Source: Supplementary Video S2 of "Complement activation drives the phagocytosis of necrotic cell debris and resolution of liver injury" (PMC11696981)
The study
The authors injure mouse liver with an acetaminophen (APAP, paracetamol) overdose or a focal burn, and test what complement proteins do in the handling of necrotic cell debris by leukocytes and in liver recovery.

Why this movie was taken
It accompanies a test in which DNAse is given intravenously to mice with injured livers, to distinguish DNA outside cells from DNA inside them. Confocal intravital microscopy of the liver of an anaesthetised mouse, single panel. Green: Sytox Green, a membrane-impermeable DNA dye; the paper says healthy hepatocyte nuclei also give background green signal. Red: most likely anti-CD11b, marking leukocytes. Probably a wild-type mouse about 24 h after APAP (not stated for this file). The exact moment of DNAse injection is not stated. The printed clock runs from 0:00 to 25:53, apparently min:s. Scale bar 50 µm.

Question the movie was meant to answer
What happens to the green DNA signal, outside and within the red-labelled cells, when DNAse is given?

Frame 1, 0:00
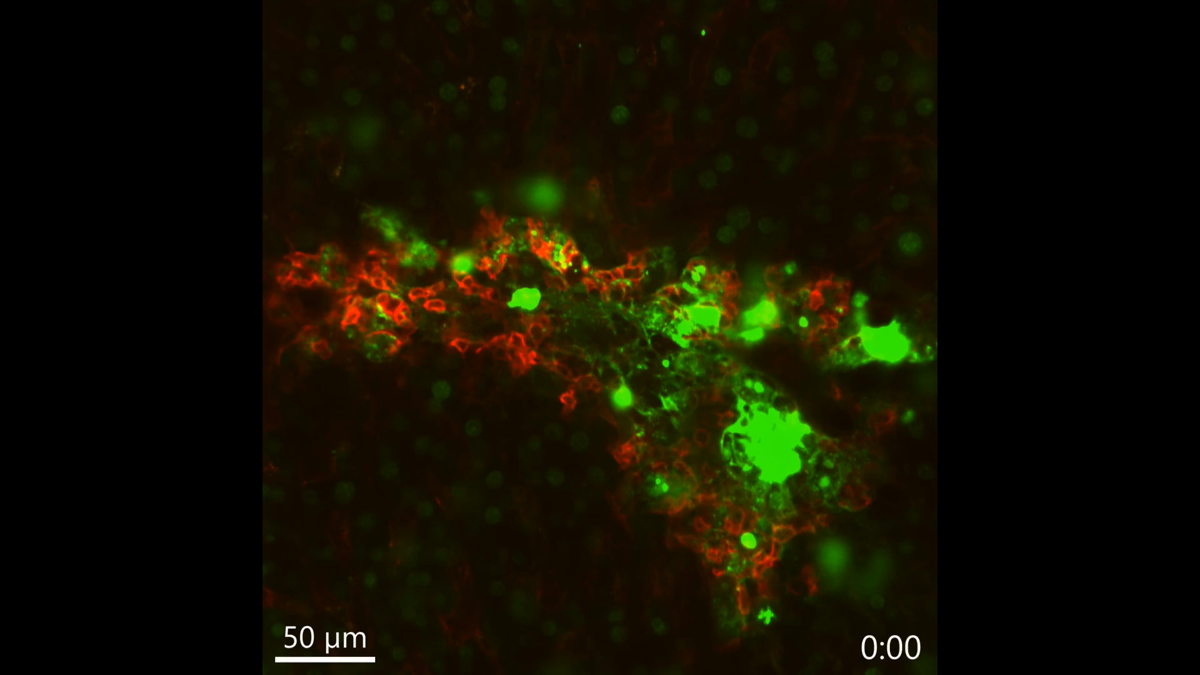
The liver is clearing a strip of necrotic tissue, and DNAse will test which of the debris DNA is still exposed. In APAP overdose, known from other work, hepatocytes around the central veins convert the drug to a reactive metabolite, lose glutathione and mitochondrial function, and rupture, spilling DNA. Neutrophils and monocytes, both CD11b-positive, then enter to break up and engulf the remains. DNAse is a protein that should digest DNA lying free but not cross an intact leukocyte membrane, so engulfed DNA should outlast it.

Here the necrotic strip runs between hepatocytes whose faint, round nuclei, some paired as in binucleate cells, indicate surviving parenchyma. Within the strip, Sytox marks exposed DNA in several forms: a mass about 40 µm across, too large for one nucleus and probably pooled from several dead cells; compact bodies that are probably dead nuclei; and a mesh of strands. CD11b-positive cells, outlined at their membranes and about 10 µm wide, crowd the lesion's edges. Some clusters hold Sytox-positive specks, which could be swallowed DNA or fragments stuck to the surface or lying above or below. So much free DNA remains that DNAse has probably not yet acted much.

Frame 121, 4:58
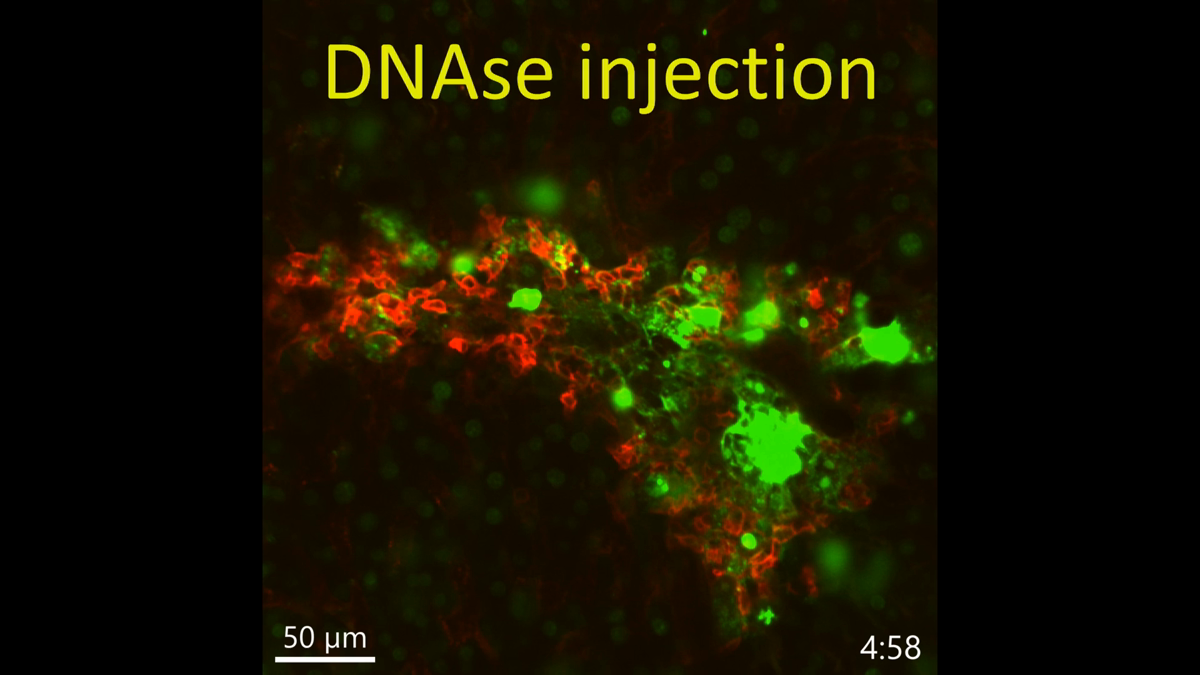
The debris DNA holds steady while the leukocytes around it keep working, and this is the untreated baseline: the label announces the DNAse injection here, so the enzyme had not yet been given. The pictures renew only until about 3:35 and then hold still up to the label, so the baseline really covers about three and a half minutes. Over it the large Sytox-positive mass keeps its bright area, and the compact bodies and even the thin strands keep their shape. Dye bleaching therefore erases little, and so do the mouse's own nucleases, which circulate in plasma but can be inhibited by actin spilled in injury (PMC11294570). Histones may also shield the DNA. One group of specks at the lesion's lower-left edge even gains signal, so local increases do not need DNAse.

The CD11b-positive cells are alive and motile but mostly stay in their clusters. They change outline and shift by about a cell width or less, and one at the lesion's lower edge turns from an open ring into a compact bright body, probably by rounding up or moving through the focal plane. Such confined movement fits cells probing or engulfing debris, though no uptake can be followed. CD11b signal across the lesion rises by about 8%, perhaps from continued antibody binding, a slight focus shift or arriving cells.

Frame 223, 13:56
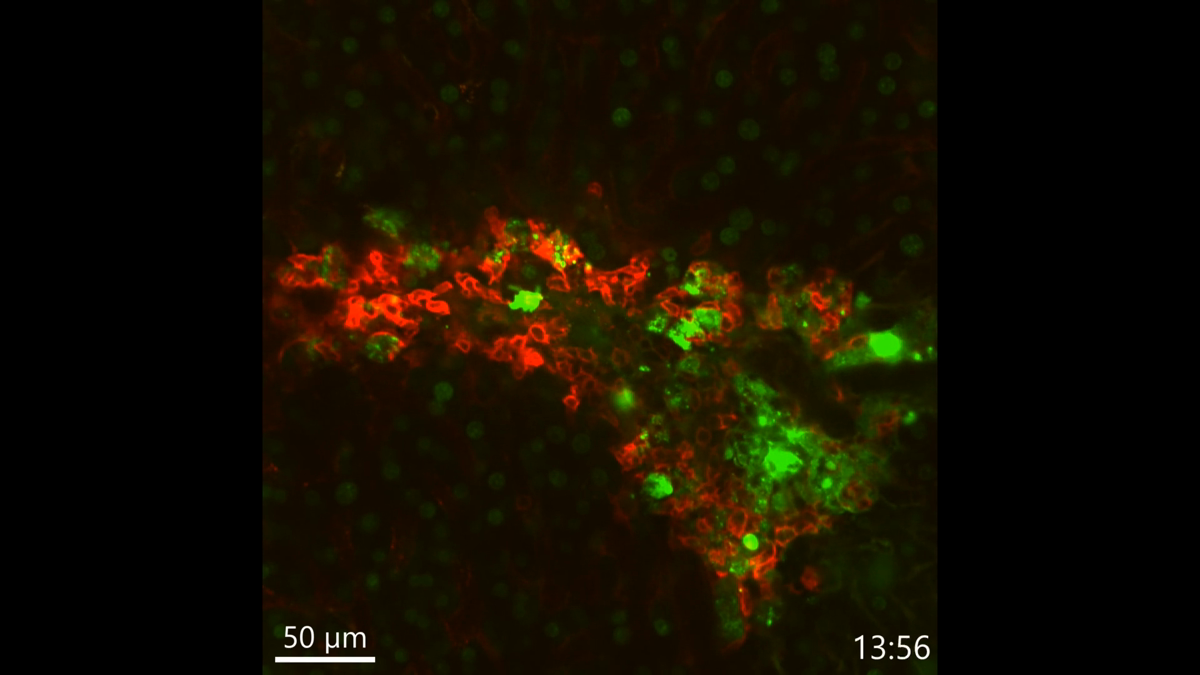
The injected DNAse is now digesting the exposed DNA, one deposit after another. At 5:58 the debris still looks like the baseline. Strands between the CD11b-positive cells of the left cluster fade first and are nearly gone by about 7:10. Around 7:30 one compact body in the upper strip turns ragged within a Sytox haze, which mostly clears by about 9:30. This is probably chromatin loosening and cut fragments drifting off while still long enough to bind dye. The strands of the mesh are largely gone by about 10:00, and blurred bodies along the strip's upper edge collapse between about 10:45 and 12:00. The large mass erodes from its edges, keeping about a quarter of its bright area at the end. The staggered starts suggest that packing and local enzyme access set each delay; saturated signal also hides early loss in the densest bodies.

Most Sytox-positive specks within the upper CD11b-positive cluster persist, as expected if they were engulfed. Lying beside leukocytes is not enough for protection, since the left cluster's strands were lost, and a round body at the lesion's lower tip survives. Hepatocyte nuclei stay sharp and visible, arguing against bleaching or focus drift. The specks at the lower-left edge continue to brighten, perhaps from newly exposed DNA or uptake. The leukocytes hold their clusters, so digestion, not their departure, explains the loss.

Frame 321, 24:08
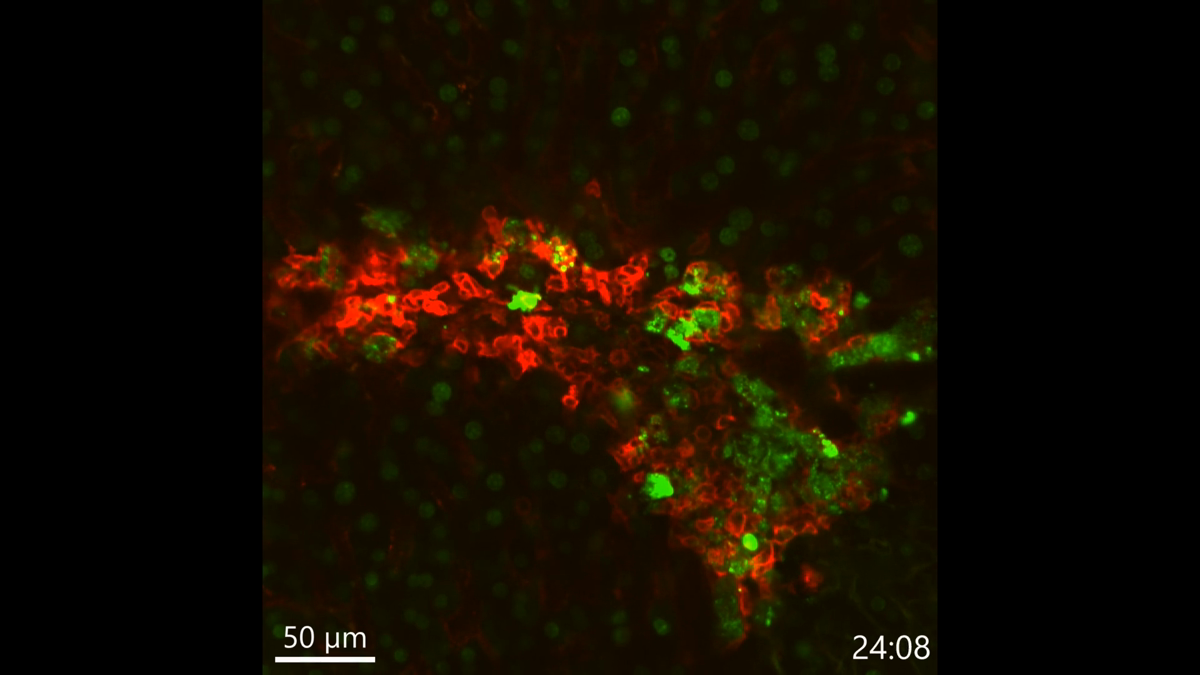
DNAse has now stripped most of the accessible DNA, and digestion is slowing because what remains is probably protected or hard to reach. Between 13:56 and about 15:30 the last bright core of the large mass collapses, and by about 17:25 the big body at the lesion's right margin has lost most of its Sytox signal. After that the residue of both fades only slowly to a dim, granular haze, perhaps short fragments, histone-bound DNA or autofluorescent debris.

The specks and clumps inside CD11b-positive clusters change little, which supports an engulfed, enzyme-shielded pool. That DNA probably took up Sytox before it was swallowed, since the dye does not cross intact membranes. However, a few compact bodies without a clear CD11b outline also persist, so dense packing may protect some DNA too.

Two sites gain DNA signal instead. The body at the lesion's lower-left edge keeps enlarging, as it has since the recording began. From about 19:20 a new cluster of bright specks, overlapping some CD11b signal, appears at the mass's right edge and grows to about 60 µm². It may be a leukocyte arriving with cargo or gathering remnants, or a cell losing membrane integrity; the frames cannot separate these. Most leukocytes still stay at the debris, so removing free DNA has not dispersed them within this time.

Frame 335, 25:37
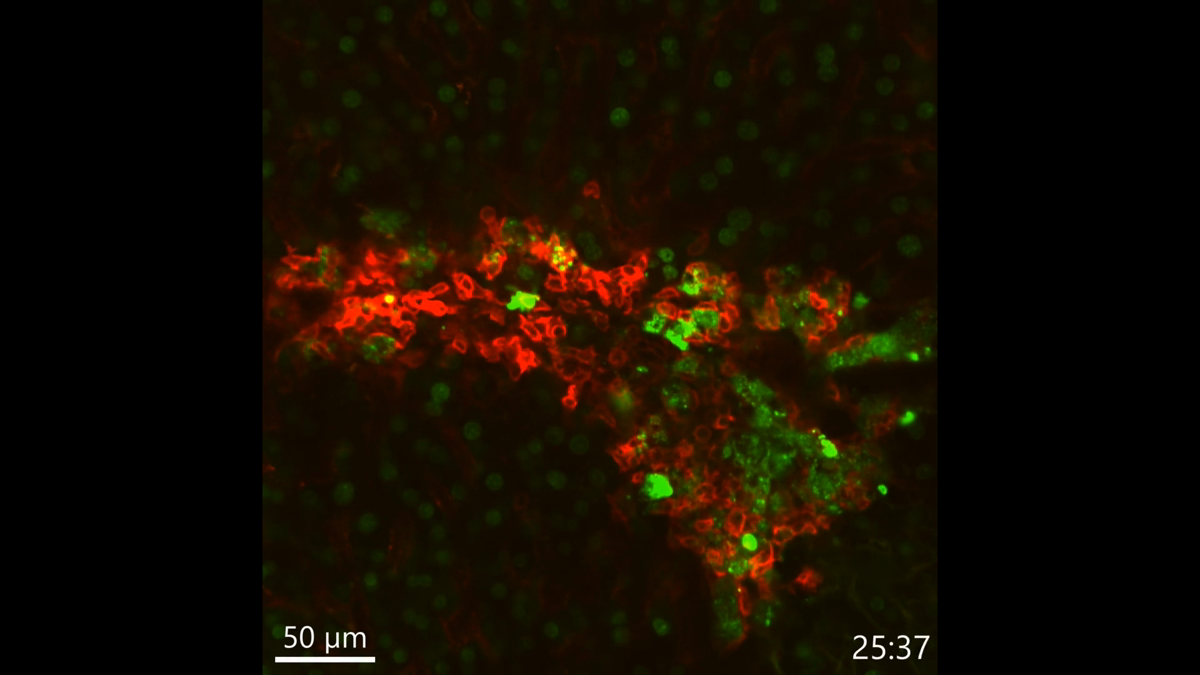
The lesion has reached a near plateau: the DNA that DNAse could reach is mostly gone, and what remains changes little over these 90 seconds. The granular residue of the large mass keeps its Sytox signal, as do the specks inside CD11b-positive clusters, while the compact body in the upper strip still shrinks slightly. DNAse may also be running down, since injected enzyme is cleared, and DNase 1 can be inhibited by actin released from injured tissue (PMC11294570). The plateau alone therefore does not prove that all the remaining DNA is shielded.

One small Sytox-positive spot at the lesion's right margin brightens clearly against this background. Little CD11b surrounds it, so it may be a newly permeable nucleus or a body drifting into the plane. A second spot, within the dense leukocyte cluster at the left, gains only a little more signal; it had been building for several minutes, which fits a leukocyte slowly gathering a fragment or carrying it into focus. Neighbouring leukocytes only stretch and shuffle in place, and the speck cluster at the mass's edge has almost stopped growing.

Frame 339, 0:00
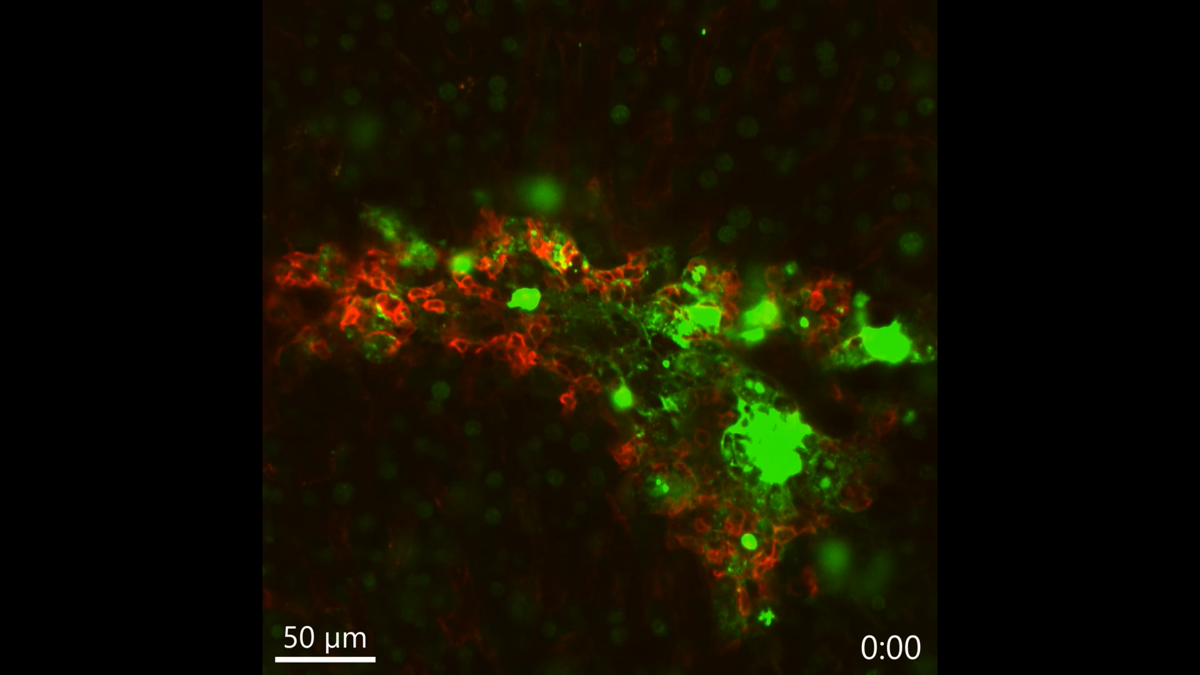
The liver has not rebuilt its DNA deposits: the recording ends at 25:52, with the plateau unchanged, and then restarts at 0:00. Set side by side, the two states give the net result. Over 26 minutes the lesion lost much of its exposed DNA, including the strands, nearly all the bright area of the large mass, the big body at the right margin and even blurred bodies above or below the plane. The speck cluster in the upper strip and the round body at the lower tip kept their Sytox signal, fitting DNA shielded by engulfment or dense packing. The body at the lower-left edge was only small specks in haze at 0:00, so it gained signal rather than survived. Hepatocyte nuclei ended slightly brighter, perhaps from continuing dye uptake or dye freed by digestion, so bleaching cannot explain the loss.

The leukocyte signal also changed: by the end CD11b is stronger, and CD11b-positive cells show in the strip's middle, where strands had lain. Nearly half of the overall rise came before DNAse, so continued antibody binding, recruitment or a slight focus shift could drive it without any help from DNA loss. Strands within the left cluster were lost, so lying among leukocytes did not by itself shield DNA.

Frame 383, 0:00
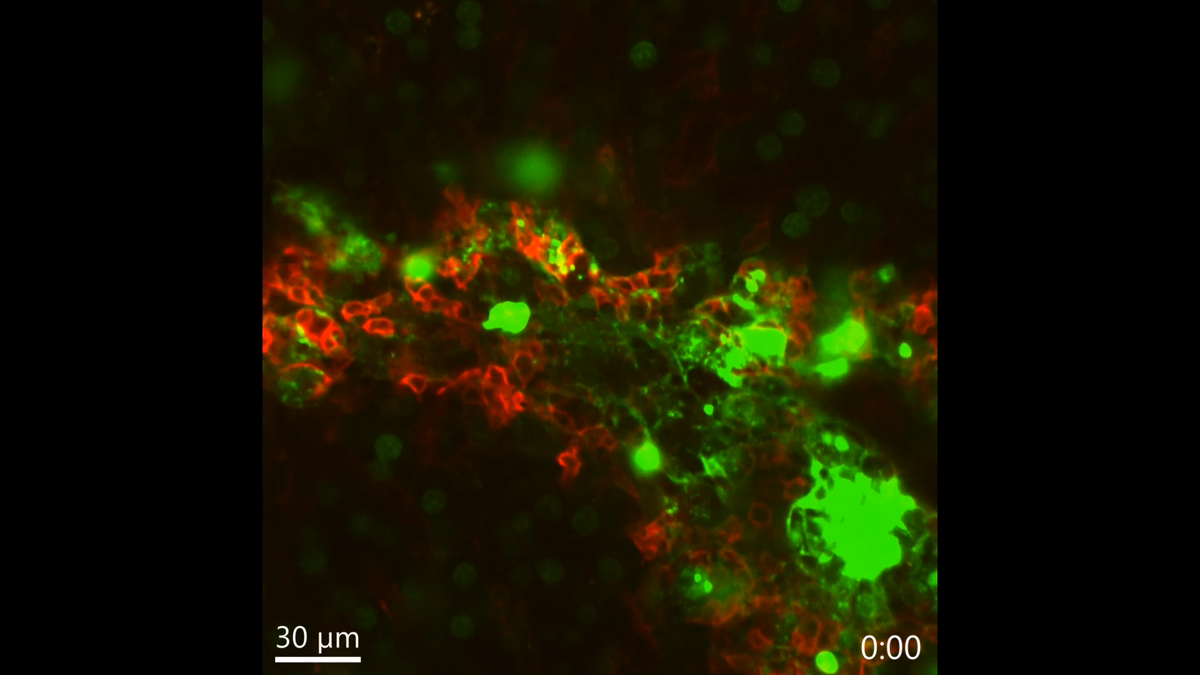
No time passes here: the clock stays at 0:00 while the view enlarges toward the CD11b-positive cluster in the upper strip, so the liver is still in its state before DNAse.

Many leukocytes there are intact, because their CD11b-lined membranes enclose dark interiors in which the cells' own nuclei exclude Sytox. The Sytox-positive specks among them are only about 2–4 µm across, smaller than the roughly 8–9 µm hepatocyte nuclei, which fits fragments of debris chromatin carried in phagosomes. They could also be lobes of a dying neutrophil's segmented nucleus, or pieces stuck to the outside; one plane cannot decide. This cluster is a good place to ask whether membranes protect DNA, with exposed strands and masses beside it as controls.

The compact bodies are not all single dead nuclei: some measure about 15 µm, so they may be swollen nuclei or DNA spread through a dead cell, though saturated signal exaggerates their size.

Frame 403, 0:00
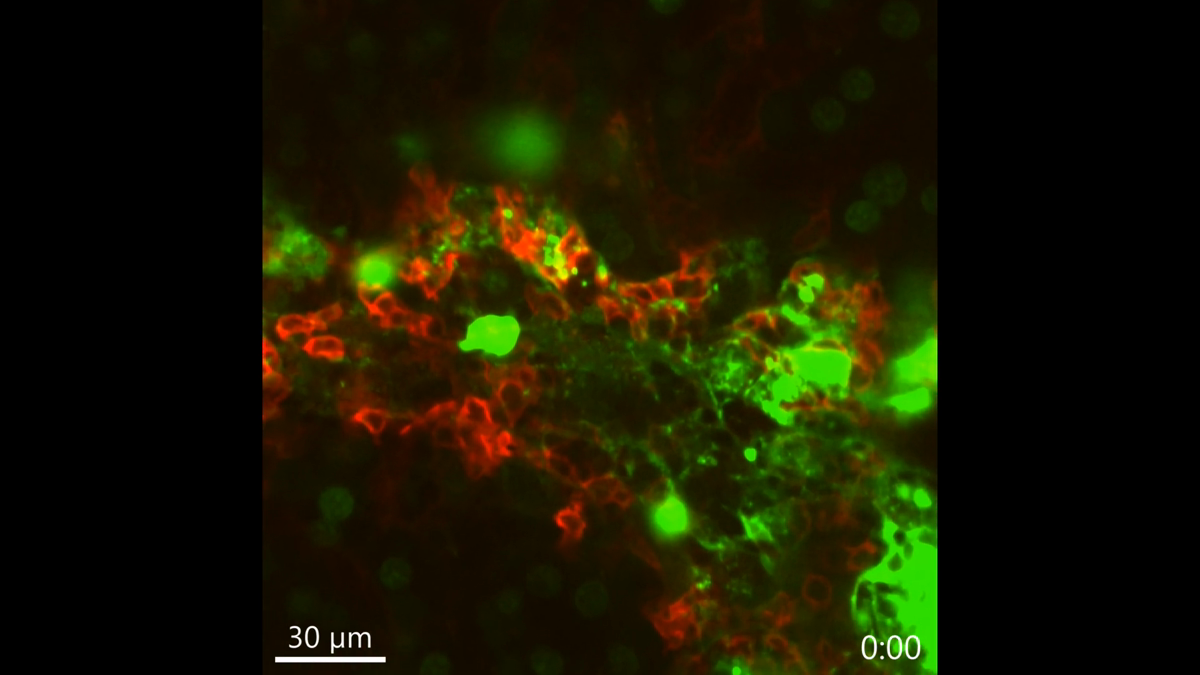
The liver is still at its state before DNAse: the clock holds at 0:00 and only the magnification increases, so no cell moves and no DNA is lost.

The closer view shows how the leukocytes meet the exposed DNA. Along the top of the block-like Sytox-positive body, about 16 µm wide, a CD11b-lined profile lies flattened against the surface, as if a leukocyte were spreading over debris too large to swallow whole. Overlap in depth could look the same. In the upper strip, by contrast, small specks sit between and perhaps within CD11b outlines, which fits debris being taken up in pieces.

Fine strands, one joined to the rounded body below the mesh, could be chromatin drawn out of ruptured hepatocytes or neutrophil extracellular traps. Sytox cannot tell these sources apart, and DNAse should digest either.

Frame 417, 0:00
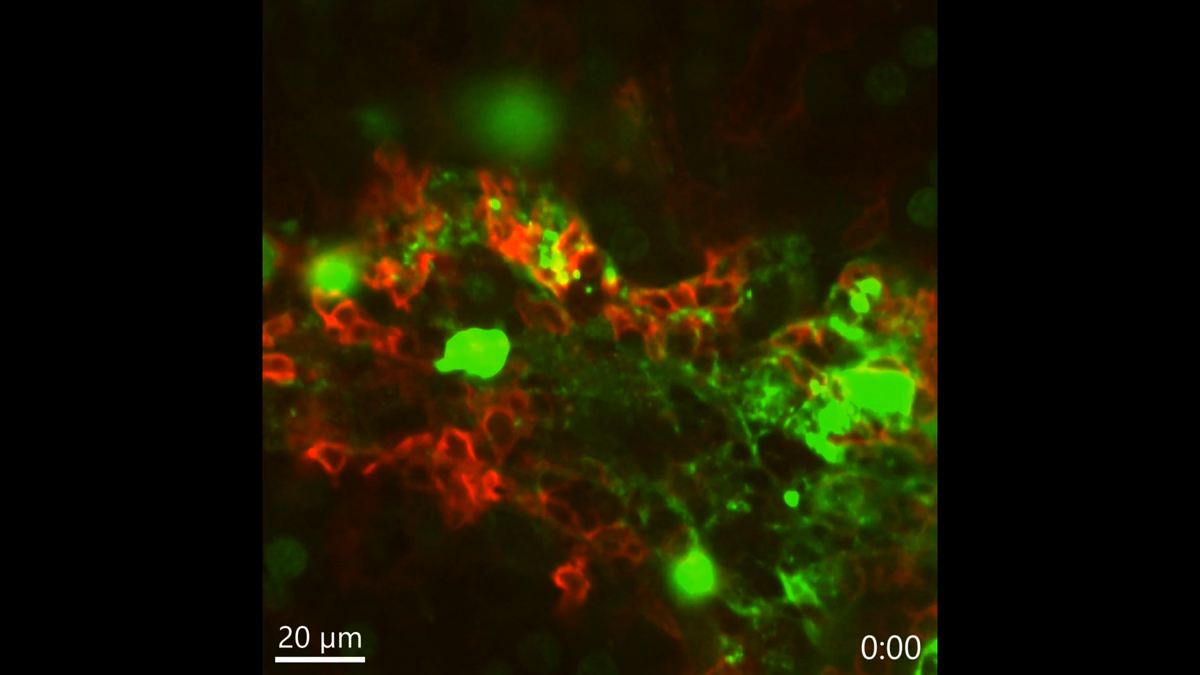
The liver has not changed: the clock still reads 0:00 and the view only enlarges, so the large DNA mass and the right-margin body leave by cropping, not digestion.

The scale helps identify some of the debris. The rounded body below the mesh is about 9–10 µm wide, close to the faint nuclei of nearby hepatocytes, but its Sytox signal is far stronger. This fits a hepatocyte nucleus whose cell has lost its membrane barrier, and the strand at its top may be chromatin leaking out. A leukocyte trap is less likely as the source of the body itself, though the strand could still be one.

Within the arch of CD11b-positive cells in the upper strip, a faint nucleus of hepatocyte size lies in an otherwise dark space. It is possibly a hepatocyte still excluding dye at the lesion's edge, or a dead one whose DNA has largely gone.

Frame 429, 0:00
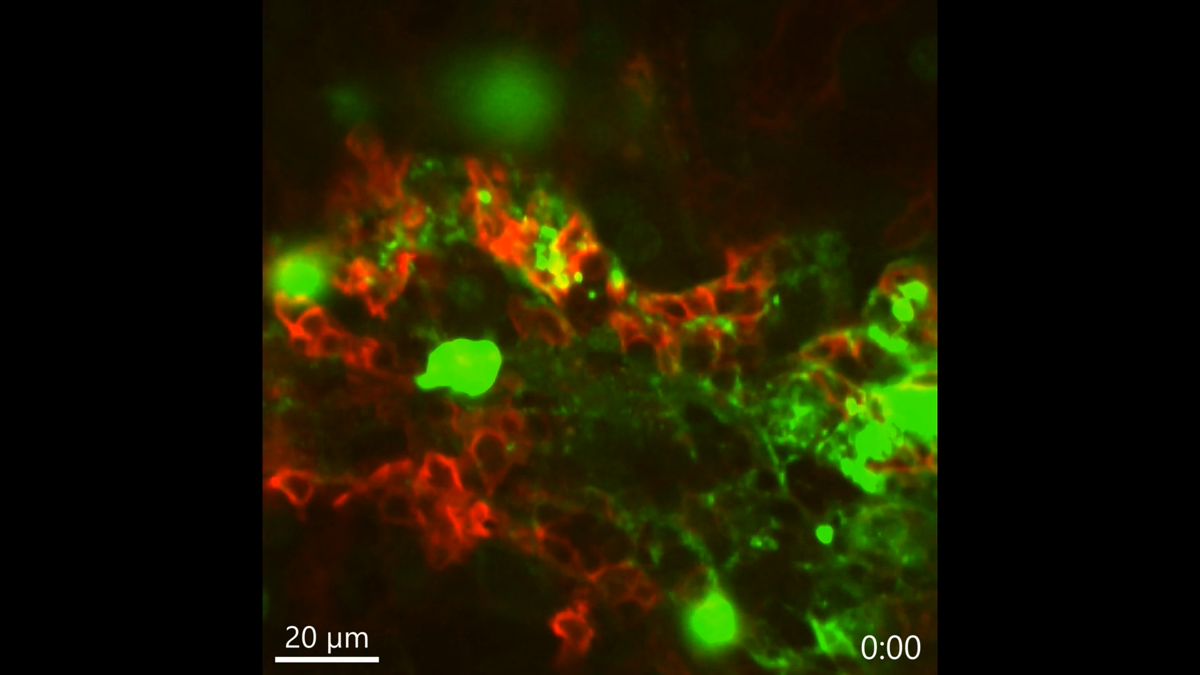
The liver is still in its pre-DNAse state: the clock holds at 0:00 and only the magnification rises, so the block-like Sytox-positive body is cut off by the view, not digested.

The closer scale shows how the debris is partitioned. CD11b-positive cells, mostly 6–8 µm across, line the upper and lower sides of the strip, while its middle holds dark spaces about 20 µm wide with dim, Sytox-positive granules and strands along their borders. These spaces are about hepatocyte size, so they may be the ghosts of dead hepatocytes, with released DNA stuck to their remaining membranes and matrix. Spaces between strands could look the same. If they are ghosts, much of the mesh is chromatin spread over corpses rather than leukocyte traps, and the leukocytes are working inward from the edges. DNA spread this thinly should be easy for DNAse to reach, consistent with its later loss.

